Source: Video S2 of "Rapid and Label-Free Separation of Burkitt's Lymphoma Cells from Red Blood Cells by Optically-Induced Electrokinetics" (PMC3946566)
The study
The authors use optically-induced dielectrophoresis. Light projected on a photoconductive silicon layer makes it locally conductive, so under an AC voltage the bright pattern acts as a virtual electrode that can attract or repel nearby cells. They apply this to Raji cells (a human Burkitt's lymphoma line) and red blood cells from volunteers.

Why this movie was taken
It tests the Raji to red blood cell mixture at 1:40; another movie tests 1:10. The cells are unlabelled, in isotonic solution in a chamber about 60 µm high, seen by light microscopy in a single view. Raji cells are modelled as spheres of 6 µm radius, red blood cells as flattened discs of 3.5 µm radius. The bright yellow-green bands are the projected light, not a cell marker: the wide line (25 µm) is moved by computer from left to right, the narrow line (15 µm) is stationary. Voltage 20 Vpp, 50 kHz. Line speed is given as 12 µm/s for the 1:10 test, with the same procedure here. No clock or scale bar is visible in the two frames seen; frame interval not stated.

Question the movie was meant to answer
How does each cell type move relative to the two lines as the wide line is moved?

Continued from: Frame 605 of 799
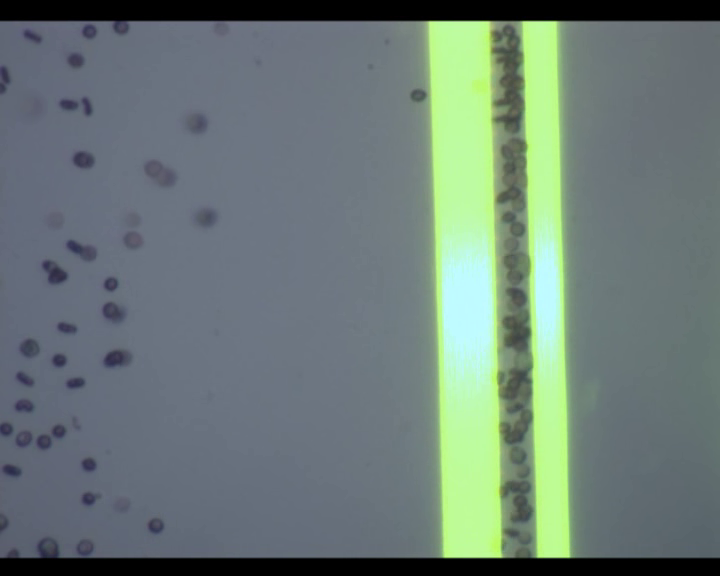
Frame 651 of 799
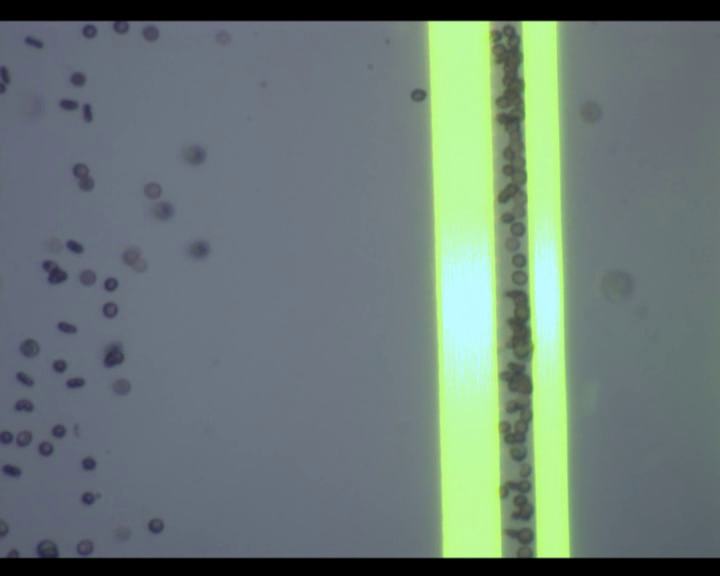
A large cell now escapes the squeeze, so the narrow line is not an absolute barrier. While the wide line is still, the upper probable Raji cell disappears from the column and small red discs occupy its place. Soon afterward a pale, blurred profile about 12-13 µm across emerges beyond the narrow line, slightly further along the background flow. It is probably the same cell, although glare hides the crossing. Negative dielectrophoresis can also push cells upward, so crowding and strong gradients probably lifted it over the line. It then moves outward by about 11 µm, much faster than the drift, as expected if the outer edge repels it.

A red cell crosses further up the line at nearly the same time: it dims a patch of light that passes right across the band, then emerges blurred. The escape is therefore not selective. Tilted red cells along the upper wide edge also collapse inward. The second Raji cell probably remains in the mid-column clump against the narrow edge, shifted about 5 µm up the column, although its outline is partly hidden.

Behind the wide line, the adhering cell stays put and blurred cells keep drifting. The nearest now drift about as far along the line as some distant ones, which weakens the gradient I described.

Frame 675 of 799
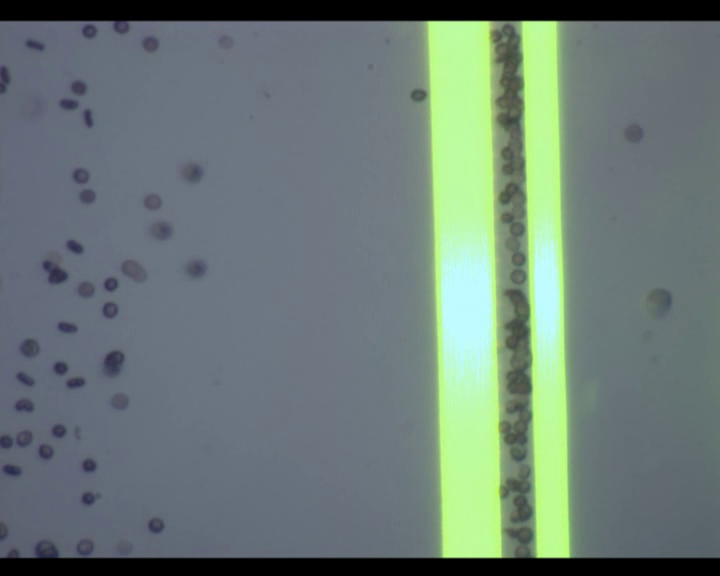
The wide line now reverses, offering a natural test: it retreats about 4 µm in two steps, then returns to where it began. The red cell column does not spring back as the valley widens. Most cells hold within about a micrometre, and edge discs are uncovered, then partly covered again, without moving. Packing is therefore largely irreversible over this time, probably because floor friction and neighbour contact exceed the remaining push. Locally, an edge-on profile in the upper column gives way to two rounder discs.

Beyond the narrow line, the probable Raji cell and the escaped red cell both move outward about 17 µm. Both slow with distance while drifting steadily along the line, supporting short-range repulsion added to flow. The Raji cell started farther out, consistent with a longer reach for larger cells. Both look sharper, probably sinking toward the focal plane.

At the trailing edge, the adhering cell is touched by light and uncovered again without moving. Farther back, a contacting red pair separates in the flow.

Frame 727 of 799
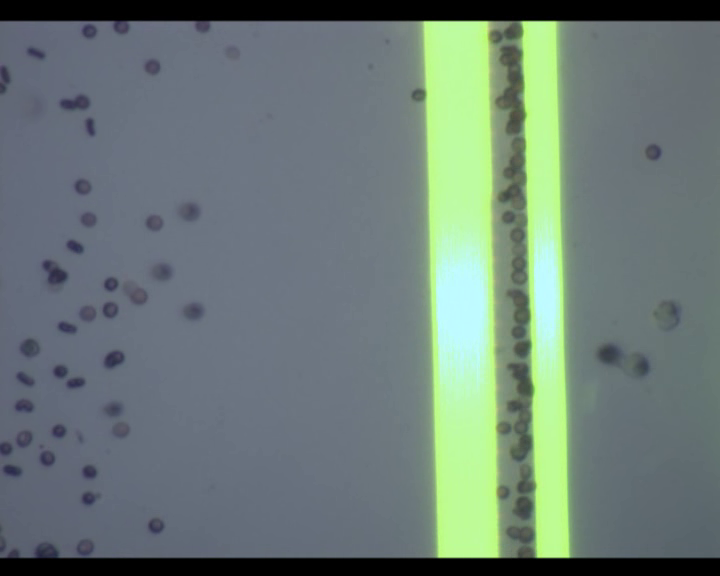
The tightening valley now expels what is probably the second Raji cell, with a dark companion, probably red cell, at its heels. The wide line advances about 4 µm in two steps, leaving a gap of roughly 9-10 µm, less than a modelled Raji diameter. A bulge spreads from the mid-column clump into the narrow line and crosses it as a dimmed patch, and a blurred pair, one large and pale, one small and dark, emerges beyond it. The blur suggests both were lifted. They move outward about 17 µm within some nine frames, the large cell leading, as repulsion predicts. The large cell's outer end is dark, so it may carry another small cell or fragment. The clump left behind thins toward single file.

The earlier escapees, now sharp, nearly stop, while blurred cells behind the wide line drift on steadily. This supports sinking into slower fluid near the floor, out of the repulsion's reach.

The wide line finally retreats about 6 µm, but the column stays beside the narrow edge. Two discs covered by light reappear in place, so adhesion held them.

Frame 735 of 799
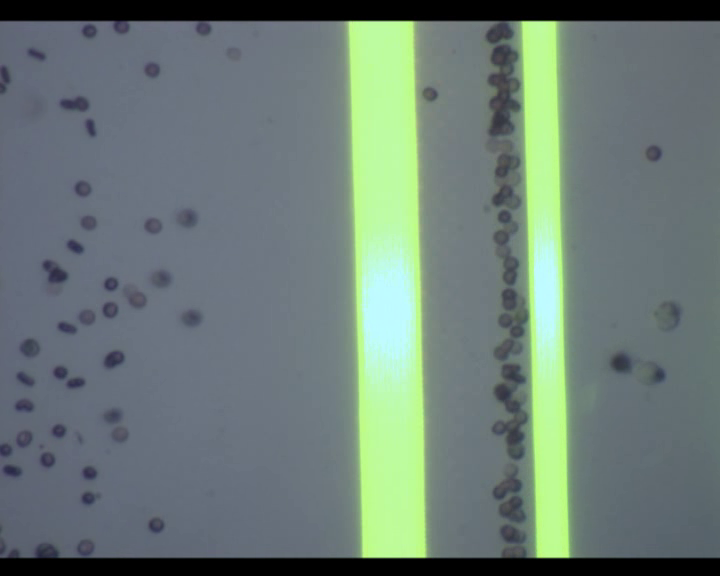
The red cell column now relaxes away from the narrow line, because the retreating wide line no longer pushes it there. As the valley widens from about 13 to 42 µm, most column cells move roughly 3-5 µm off the narrow edge, mainly in the first few frames, then nearly stop. They move far less than the valley's midpoint, so the narrow line's negative dielectrophoresis probably acts only at short range before floor friction and neighbour contact win. The packing I called largely irreversible is therefore partly reversible. Two outlying discs barely move, and the column closes up to them.

The cell I called adhering is passed over by the light and emerges between the lines, about 4-5 µm further inward, so its hold on the floor was not permanent.

Beyond the narrow line, the probable Raji cell and its red companion move outward only about 5 µm, much slower than just after escaping, again supporting short-range repulsion. The earlier escapees nearly rest, while blurred cells behind the wide line keep drifting with the flow.

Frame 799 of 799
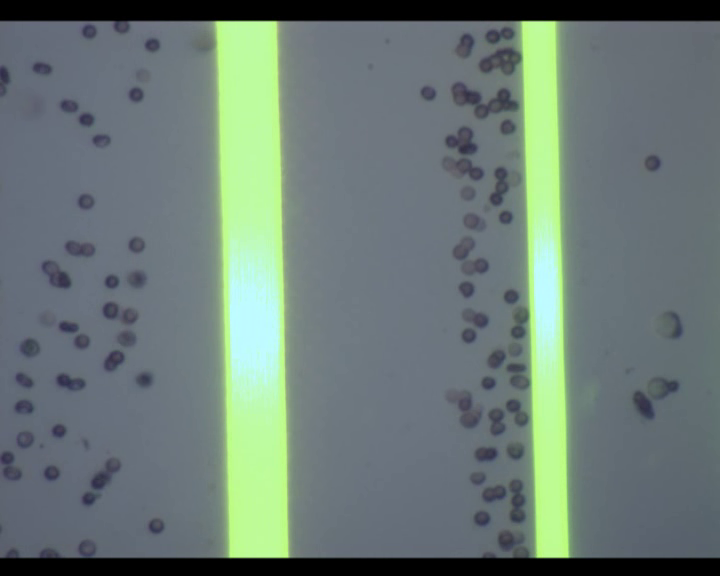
The field now spreads the cells outward again: as the wide line retreats about 55 µm and stops, the red cell column loosens into two ragged lanes. Cells on its open side move roughly 10-15 µm from the narrow line, mostly early and partly after the wide line has stopped, then nearly rest. The narrow line's negative dielectrophoresis therefore reaches further than I inferred, although cells left against its edge show uneven floor friction.

The retreating edge drives red cells behind it backward, the closest by 20 µm or more. Their backward motion slows near the end while drift along the line continues, separating repulsion from flow. Around frame 788 several dark rods turn more face-on within a few frames, so the field may have weakened or been switched off, but others stay edge-on.

Beyond the narrow line, the first probable Raji cell nearly rests. The dark companion sharpens into a profile about 11 µm long, probably two stacked red cells, and slides past the second Raji cell, which carries a small dark body, perhaps a red cell or fragment, on its outer side. Both followed Raji cells have thus crossed while most red cells stayed behind: an enrichment, but an impure one.

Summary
An uneven field polarises cells according to size, membrane and orientation. Both cell types were mainly repelled by the lit edges, consistent with negative dielectrophoresis. Times are frame numbers, because the movie has no clock.

From about frames 1 to 239, red cells first tilted and the wide line then drove cells toward the narrow line. One probable Raji cell kept ahead without contact, while red cells chained and often rode closer to the edge or were overtaken. From 239 to 605, small advances packed both types into a shrinking valley about 13 µm wide. Many red cells moved late and singly, probably because floor friction or adhesion delayed them. Between 605 and 651, with the wide line still, a large cell, probably the upper Raji cell, emerged beyond the narrow line, and a red cell crossed further up. Between 675 and 727, as the valley shrank to about 9-10 µm, the probable second Raji cell followed with a dark companion, probably stacked red cells. The blurred profiles suggest lifting. By 799, the wide line had retreated and the remaining red column had loosened outward. Background flow moved cells throughout.

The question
The movie answers partly. Both types moved away from the wide line, so the sign of the response did not separate them. The probable Raji cells responded at longer range (frames 1-201), as expected if force rises with the cube of radius but drag only in proportion to it [PMC10745986], whereas red cells responded nearer the edge and unevenly, some being passed over. Both were then trapped together (341-605).

The types separated at the narrow line: both followed Raji cells appeared beyond it (651, 727), while most red cells stayed on the near side (799). A few red cells also crossed, so this is enrichment, not purification. In the companion 1:10 recording, several large cells and a few red cells likewise ended beyond the narrow line. Glare hid the first Raji crossing; the second crossed only as a dimmed patch. Identities rest on size and texture, only two Raji cells were followed, and a less certain third large cell began behind the wide line and was never swept forward. This movie alone cannot show how performance depends on the 1:40 ratio.

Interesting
1. Red cells turned edge-on and joined into rows (101-239), and several later turned face-on, some nearly together around frame 788. This probably reflects field torque and dipole attraction. I am fairly confident of the turning, less of the cause. Switching the voltage with the light pattern fixed, and varying frequency, would test it.

2. Red cells left a stationary edge at different moments (359-601); one long-held cell behind the line was later displaced (735). Unequal floor adhesion is likely, though cell height or membrane differences could contribute. An anti-adhesive coating, with height-resolved tracking, should reduce the spread if adhesion matters.

3. The probable Raji cells looked granular at frame 1 but paler and smoother beyond the line at 799, one with a dark crescent at its side and the other with a small dark body attached. This could be defocus or adhering red cells; blebbing, swelling or field damage to the membrane is possible. My confidence is low. Focus stacks, a membrane-impermeant dye such as propidium iodide, and regrowth after sorting would test it.

